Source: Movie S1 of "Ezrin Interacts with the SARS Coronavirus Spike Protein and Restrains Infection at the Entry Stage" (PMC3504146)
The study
The authors look for host-cell proteins that bind the cytosol-facing tail of the SARS coronavirus Spike envelope protein, and test whether one of them, the membrane-actin linker ezrin, has a role in virus entry.

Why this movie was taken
To look at virus-like particles and ezrin together in a live cell early in infection. Vero E6 (African green monkey kidney) cells stably express wild-type ezrin fused to RFP (red). Lentiviral particles carrying SARS-CoV Spike contain GFP-tagged Vpr (green). Particles were bound on ice for 30 min, unbound ones were washed off, and the cells were kept at 37°C for 30 min before recording. Imaging is by TIRF, which shows a layer of about 200 nm at and beneath the plasma membrane. Single panel, both colours merged; 50 frames, 3 s apart, about 2.5 min. The dashed outline (probably the cell edge) and white arrowheads were drawn by the authors. Scale bar 40 µm according to the caption; it is not evident in the frames checked.

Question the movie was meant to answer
Where are the green particles relative to the red ezrin signal near the plasma membrane, and how do both behave over time?

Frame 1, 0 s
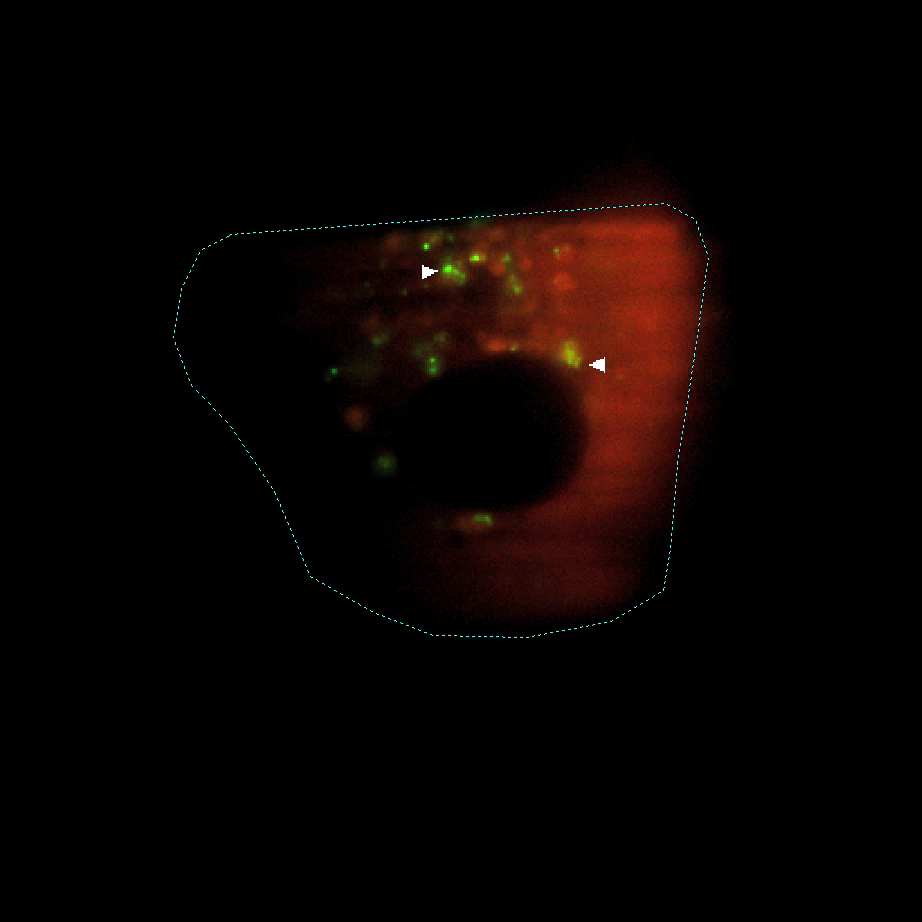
SARS-CoV Spike on these lentiviral particles normally binds ACE2 on Vero E6 cells. In other work, such pseudoparticles are taken up into endosomes, where proteases trigger Spike to fuse the viral and host membranes. Ezrin links membrane proteins and PIP2 to cortical actin, switching between a closed cytosolic form and an open linker. Spike's tail lies inside the virion, so particle-borne Spike could meet ezrin only once fusion has begun. The movie probes whether particles and ezrin occupy the same sites, and whether they stay together.

After 30 min at 37°C, entry is probably under way in many particles. Vpr-GFP marks viral cores as single puncta and clusters, concentrated toward one cell margin and beside the large oval that excludes ezrin, probably the nucleus. Ezrin-RFP forms a broad sheet over one side of the cell, plus discrete patches. The two labels overlap in the arrowed cluster beside the oval, less clearly at the other arrowhead; some puncta have little ezrin, and some ezrin patches no particle.

Vpr-GFP cannot tell surface-bound, endosomal or fused particles apart. If the oval is the nucleus, the illumination probably reaches deeper than 200 nm, so juxtanuclear particles may be in endosomes. Overlap in one frame does not show binding.

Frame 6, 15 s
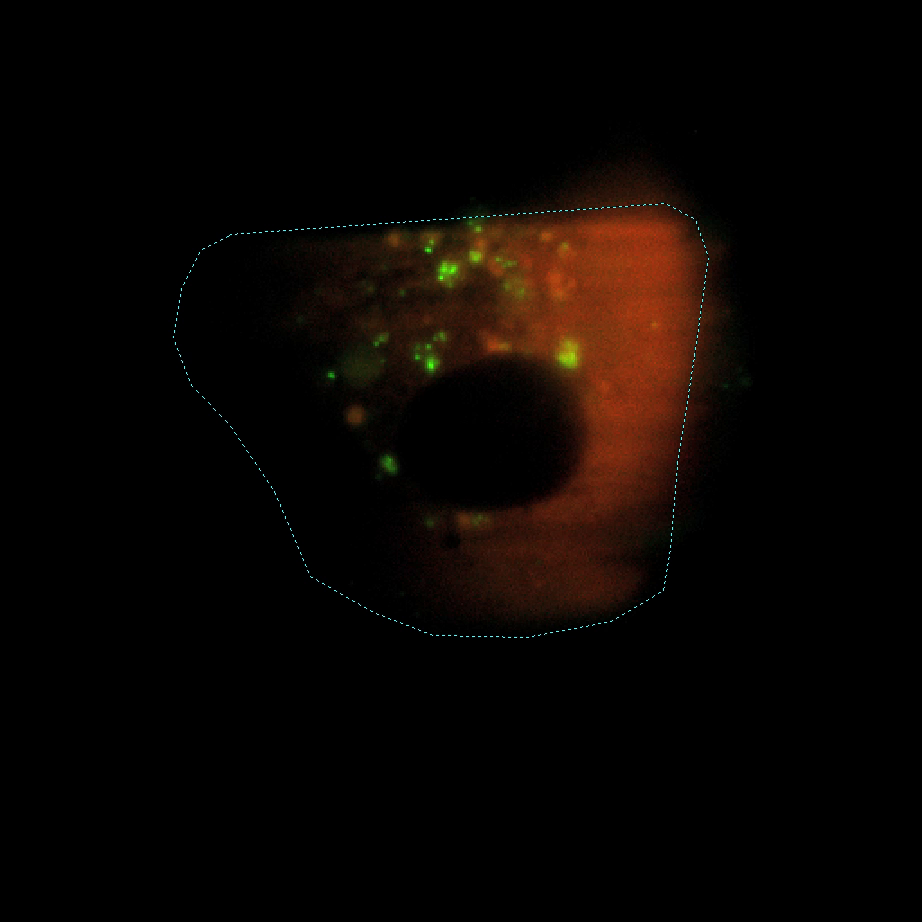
The particles rearrange within small neighbourhoods but do not travel across the cell. In the cluster near the cell margin, Vpr-GFP puncta change their spacing every few seconds, yet the group stays in place, as do those around the oval. This would fit several virions jostling inside shared endosomes, or particles loosely tethered at the membrane. Microtubule motors can carry endosomes much farther in 15 s, so most of these carriers are probably not on sustained runs now.

Ezrin stays in the same places but is not static. The large patch near the margin divides into lobes with a small satellite from about 9 s, when Vpr puncta lie at its inner edge. Along the oval, a Vpr punctum that began clear of a bright ezrin patch shifts over to touch its edge by 9-12 s, while the patch stays.

The arrowed juxtanuclear cluster keeps both labels throughout, so its overlap is not momentary. However, it lies over diffuse ezrin, which could create part of that overlap, and without displacement it cannot show co-transport. Vpr-GFP and its background brighten together, even outside the cell, so this is not evidence of particle recruitment.

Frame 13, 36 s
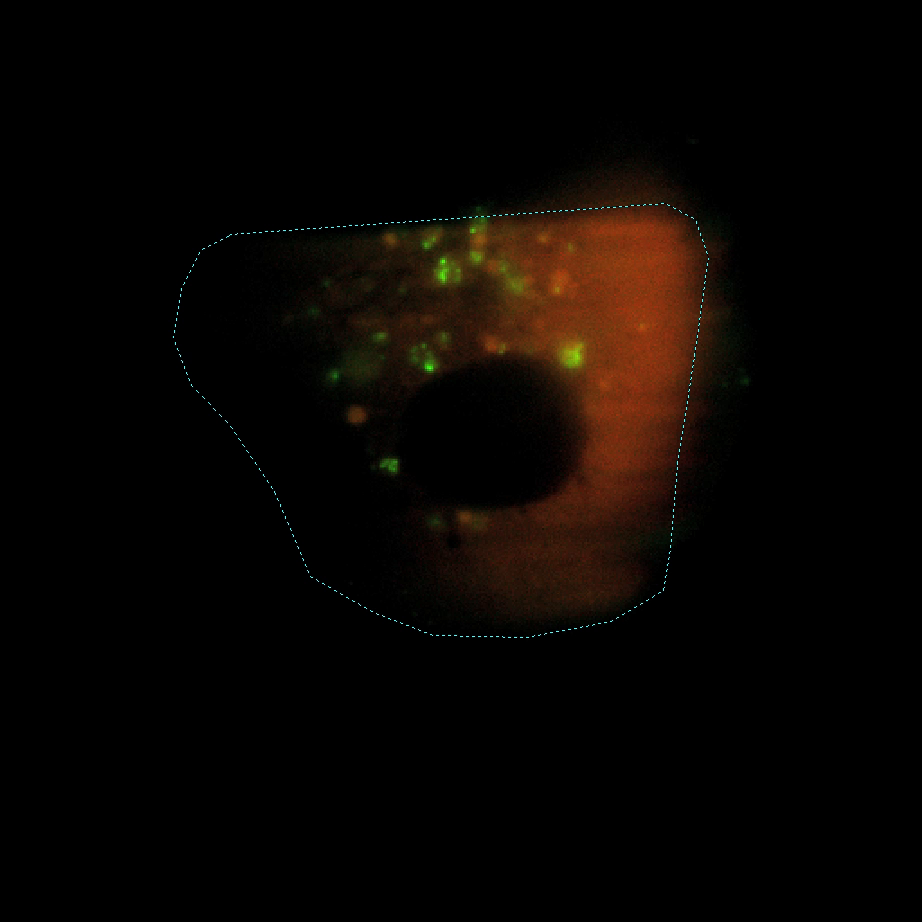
Most Vpr-GFP cores stay corralled in the same small groups, which supports local confinement over sustained transport. In the large group near the cell margin and the one beside the nucleus-like oval, puncta trade places and now sit partly in arcs around dimmer centres. Probably several virions share an enlarged endosome, some lying against its membrane, although loosely clustered particles would look similar.

One virion does move together with ezrin. A small spot in the broad sheet carries both labels; it shifts toward the sheet's outer margin until about 27 s, then back inward by 36 s, past its starting point, with Vpr and ezrin moving together. Its ezrin does not rise and fall with Vpr, so spill-over between labels is unlikely. A small endosome bearing ezrin, or a particle riding a shifting cortical structure, would do this.

Nearer the particle groups, the Vpr punctum along the oval still touches the edge of its ezrin patch, and another appears repeatedly at the inner edge of the large patch from 21 s. The arrowed juxtanuclear cluster keeps both labels in place, and its swings in balance match cell-wide changes.

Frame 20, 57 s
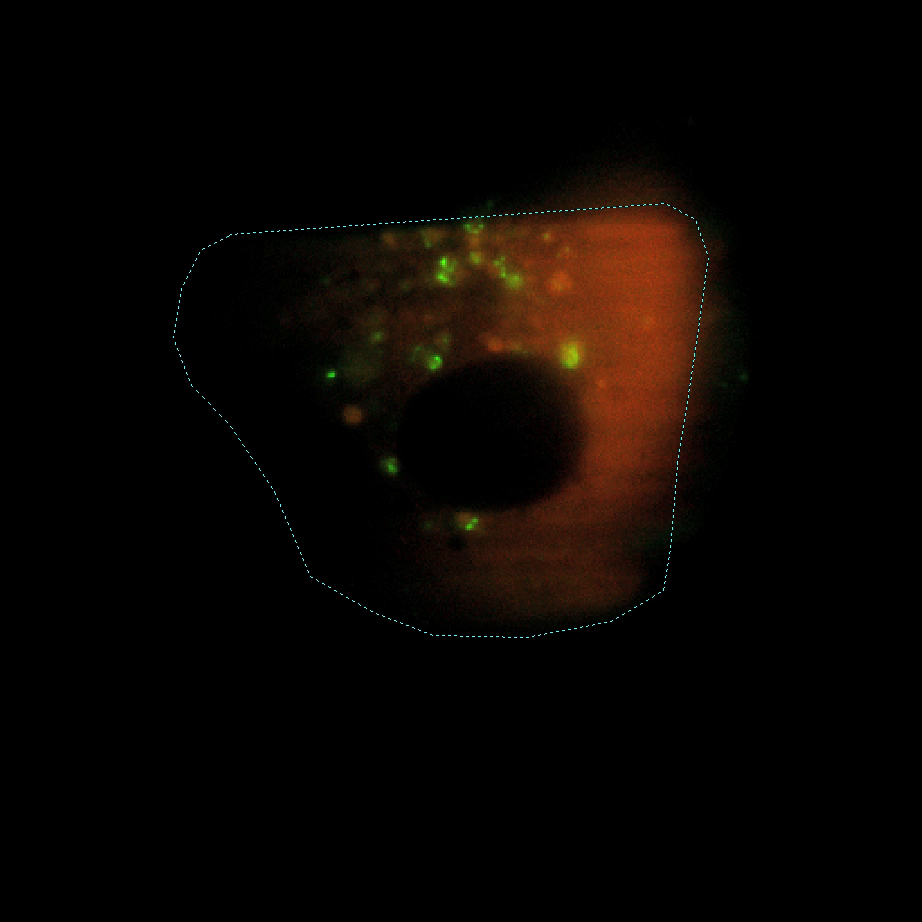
The virions remain confined nearly a minute into the recording, but one pairing with ezrin becomes clearer. On the side of the nucleus-like oval away from the main particle groups, Vpr-GFP cores lay beside a small ezrin patch at the start, became faint by about 30 s, and return from 42 s. They now lie against the patch on the side away from the oval, dimming at 54 s and sharpening again at 57 s. They probably moved within, or in and out of focus with, a compartment that also carries ezrin.

Association is not universal or fixed. On the opposite side of the oval, the Vpr punctum that had touched its ezrin patch moves clear of it from about 42 s while the ezrin stays. At the large patch nearer the margin, a Vpr punctum lies over the inner edge at 48 s, then toward another side by 54 s.

The small spot in the sheet, which carries both labels, now drifts back toward the sheet's outer margin. Its shared reversals indicate that core and ezrin belong to one moving structure, but local wandering fits better than sustained inward transport.

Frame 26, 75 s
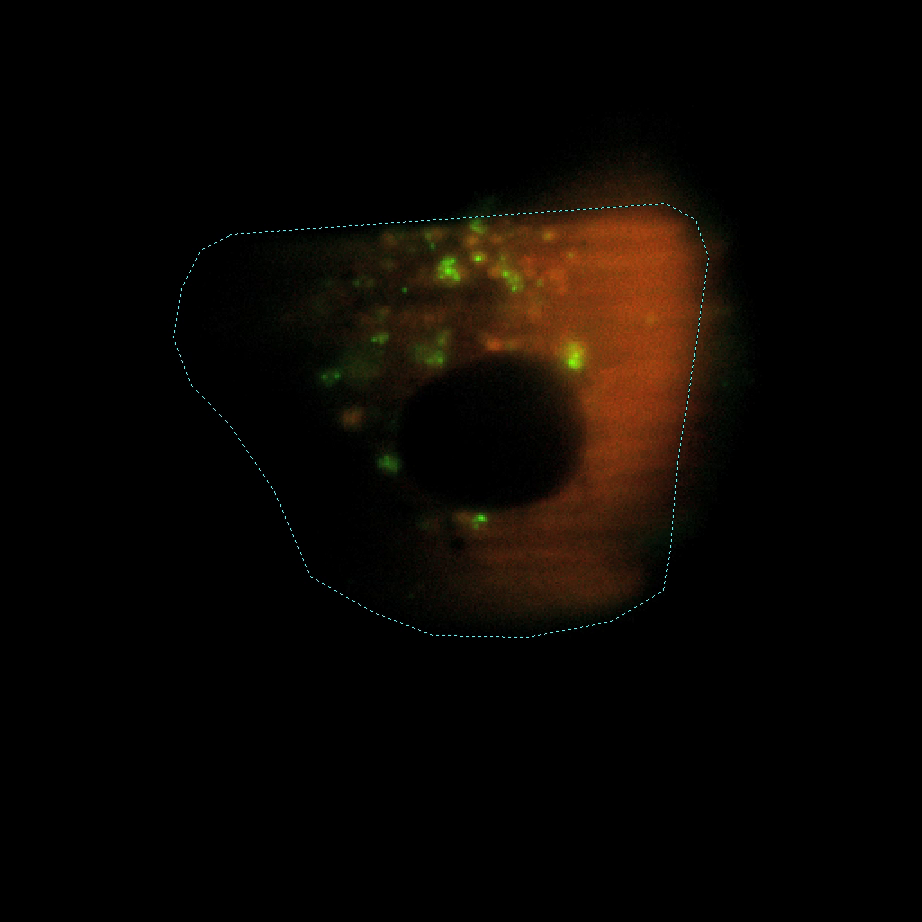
One ezrin-bearing structure starts to drift while most virions keep shuffling inside confined groups. Between the cell margin and the large ezrin patch, a rounded ezrin body with a Vpr-GFP core at its edge, present since the start, shifts inward from about 60 s, and both labels move by a similar distance. Neighbouring structures do not follow, so the cell has not simply shifted. An endosome carrying a virion, with ezrin on its cytosolic face, would move this way; in HeLa cells ezrin has been found along endosomal membranes [PMC11820125].

On the far side of the oval, pairing is looser. The puncta dim at 66-69 s; from 72 s a bright punctum sits farther along the oval, toward the ezrin sheet, while the patch stays behind. This weakens my earlier suggestion of a shared compartment there: the core may have shifted within a larger endosome carrying ezrin on only part of its membrane, or the two merely lay close together.

The arrowed juxtanuclear cluster overlaps ezrin in place while its cores rearrange. The large ezrin patch loosens into lobes again, and its Vpr punctum moves to its outside edge. The stronger ezrin at 69 s is cell-wide.

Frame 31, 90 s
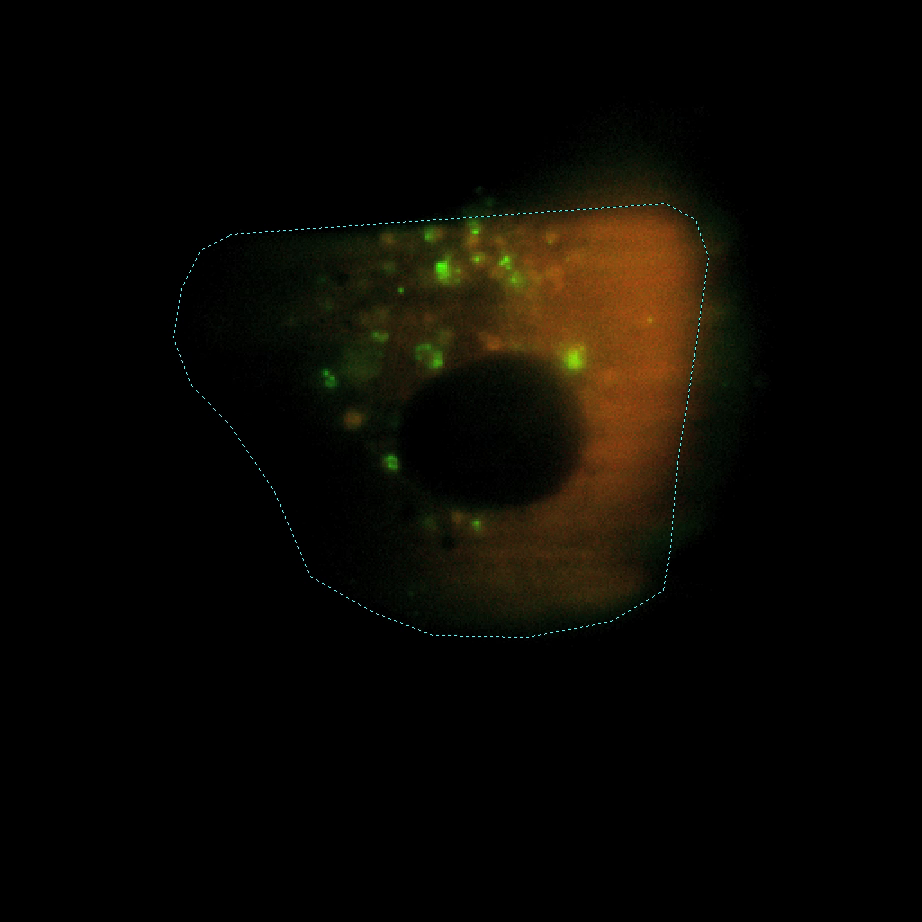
The virions keep rearranging inside confined groups, most visibly near the cell margin. There, a loose strand of Vpr-GFP cores separates from about 84 s into two neighbouring clumps, while the brightest group beside it condenses. Near the nucleus-like oval, one group again forms an arc around a dimmer centre, and an outlying pair has changed orientation without leaving its site. Together these fit several cores moving around inside shared endosomes, probably near the membrane, though loosely tethered clusters remain possible.

On the far side of the oval, the punctum that had separated from its ezrin patch dims, then is distinct again. Core and patch both shift slightly away from the sheet, so their spacing hardly changes. They lie apart but may still be linked; neither binding nor full separation is shown.

A small ezrin patch beside the oval, near the arrowed cluster, had been visible until about 63 s and returns at 81-84 s, both times without a clear virion: ezrin structures can form or come into focus independently of particles. The arrowed cluster keeps both labels in place; its ezrin-dominated look at 78 s is a cell-wide signal change.

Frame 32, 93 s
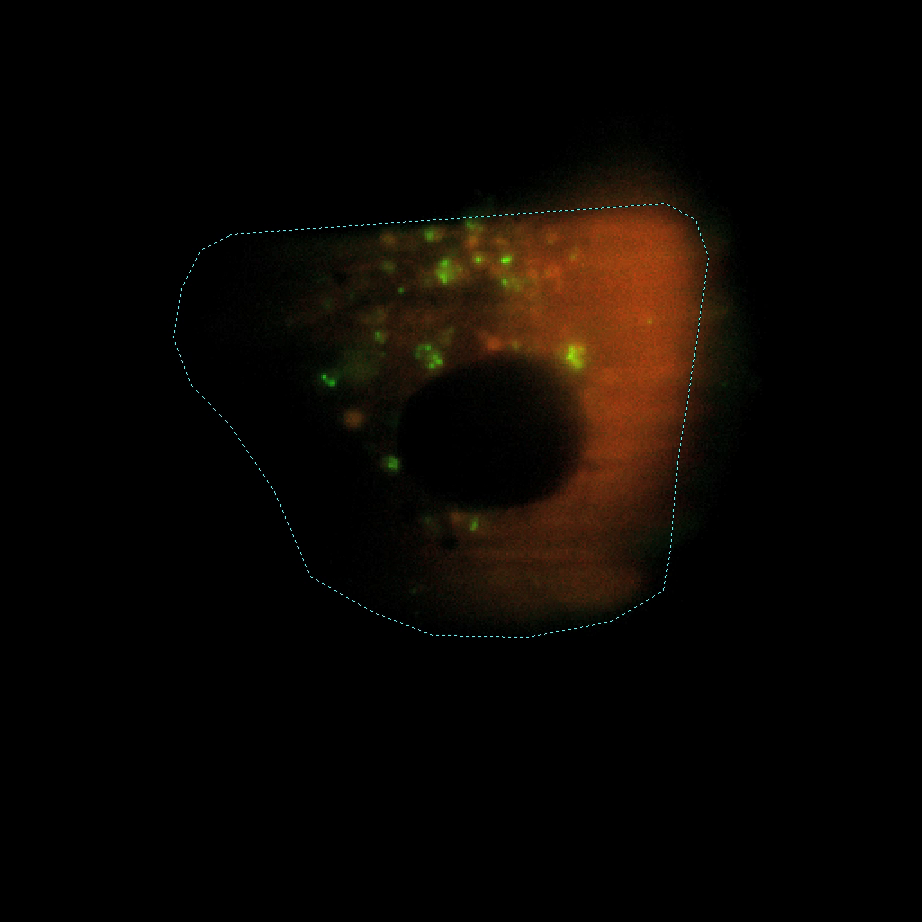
Virion groups open and close within seconds without leaving their sites, so the tightening of the brightest group near the cell margin at 90 s was not lasting compaction. Its Vpr-GFP cores now spread into an elongated cluster, while the arrowed juxtanuclear cluster loosens from one compact mass into several lobes. Beside the nucleus-like oval, cores still form an arc around a dimmer centre. Reversible rearrangement probably reflects virions moving, or tilting in and out of focus, inside multi-virion endosomes; it does not indicate fusion or core release.

The arrowed cluster still overlaps ezrin as its cores separate, but the surrounding diffuse ezrin keeps that ambiguous. Along the oval, a faint Vpr spot becomes distinct near, but not on, an ezrin patch that stays put; one frame cannot establish an encounter. Ezrin looks stronger against Vpr across the whole cell, so this is not local recruitment.

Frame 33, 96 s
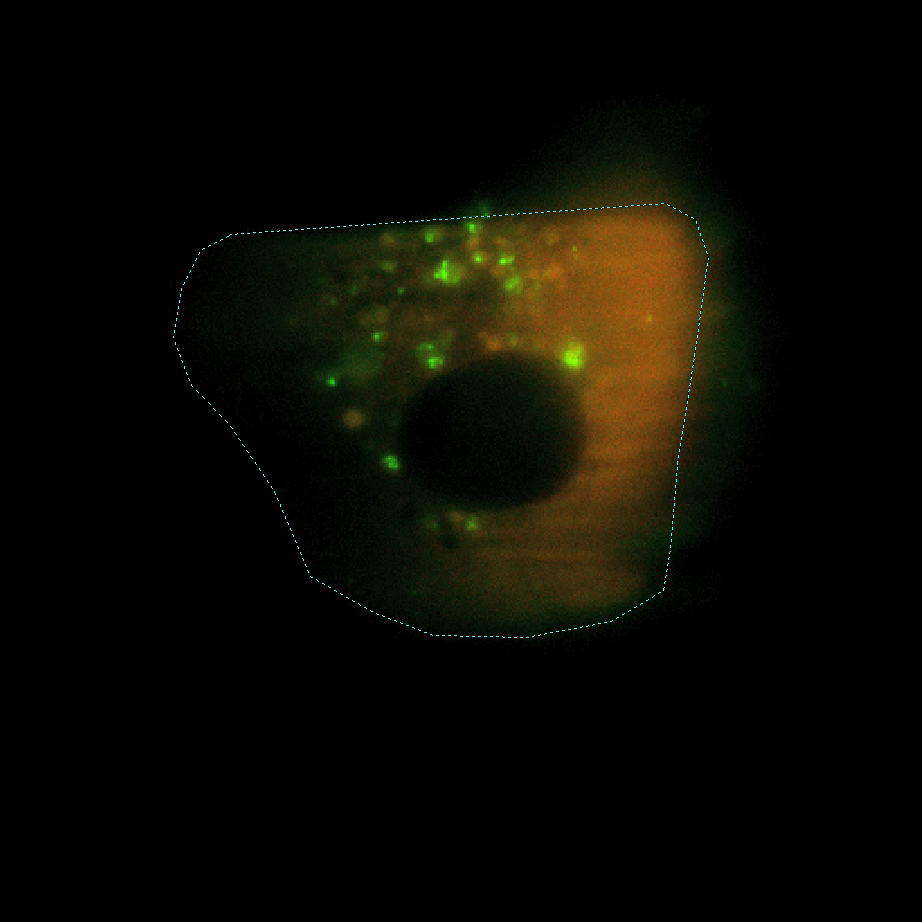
Virion groups reorganise again within a single 3 s interval, each at its own site, which supports rapid local motion inside confining compartments. The brightest group near the cell margin gathers its sharpest Vpr-GFP cores on one side of a dimmer, rounded Vpr area. Beside the nucleus-like oval, the arc gives way to a compact clump and a fainter neighbour. Cores probably tumble within multi-virion endosomes, with some leaving focus, as may one member of the outlying pair, now barely visible. Loosely tethered clusters could still look similar.

The arrowed juxtanuclear cluster becomes compact again over ezrin, so its loosening at 93 s was reversible. Along the oval, the faint Vpr spot stays beside the ezrin patch without merging, so the pair shows proximity but no binding.

Vpr now brightens relative to ezrin across the cell and outside it; the yellower ezrin patches, including an isolated one without a distinct core, therefore do not indicate new virion arrival.

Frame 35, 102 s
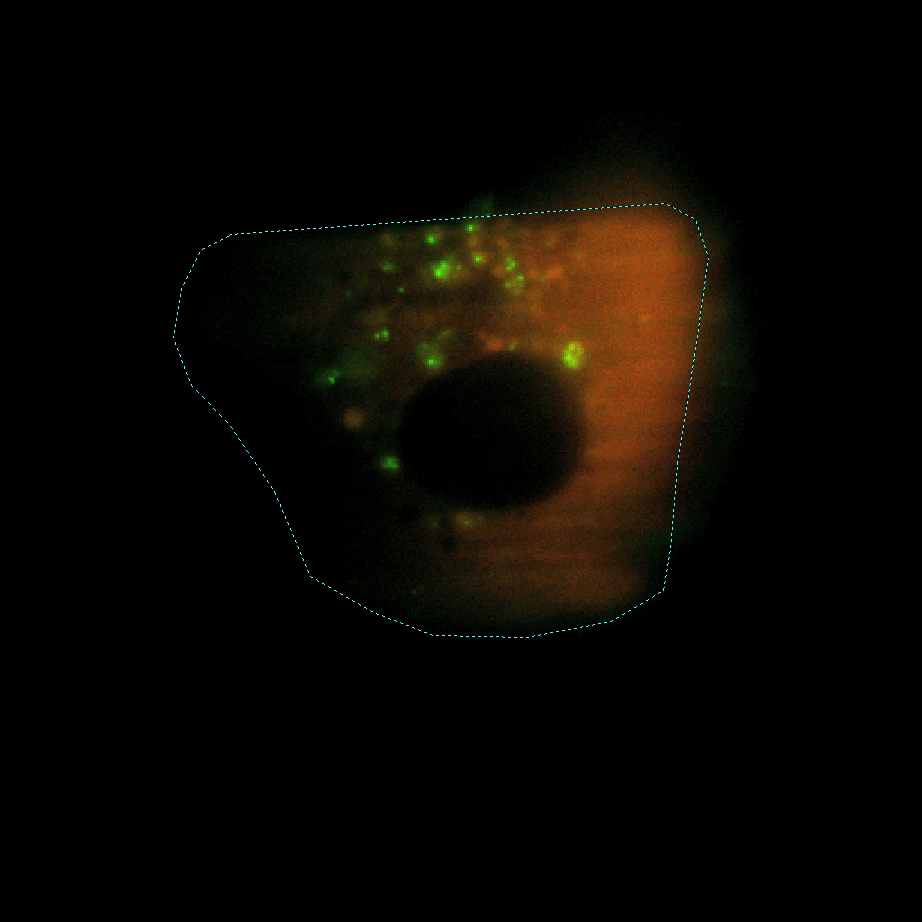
Virions and ezrin come back together at one site. On the far side of the nucleus-like oval, the Vpr-GFP punctum that had left its small ezrin patch shifts back at 99 s and overlaps the patch's edge at 102 s, dimming as it does. A core moving within one compartment that carries ezrin on only part of its membrane would explain this, so that shared compartment, which I doubted at 75 s, is plausible again. Chance crossing at different depths remains possible, and the overlap does not show that Spike's tail binds ezrin.

A new Vpr site has also emerged near the cell margin, beyond the brightest group on the side away from the ezrin sheet. It was almost dark at 24-54 s, but reaches about half the brightness of established groups at 99-102 s. Because those groups do not brighten likewise, a virion probably rose into focus there; no lateral approach is visible.

The arrowed juxtanuclear cluster opens from a compact mass into a ring of Vpr around a dimmer centre, still over ezrin. Cores probably lie around the edge of a multi-virion endosome. Vpr falls relative to ezrin across the whole cell, so dimming alone does not show core loss.

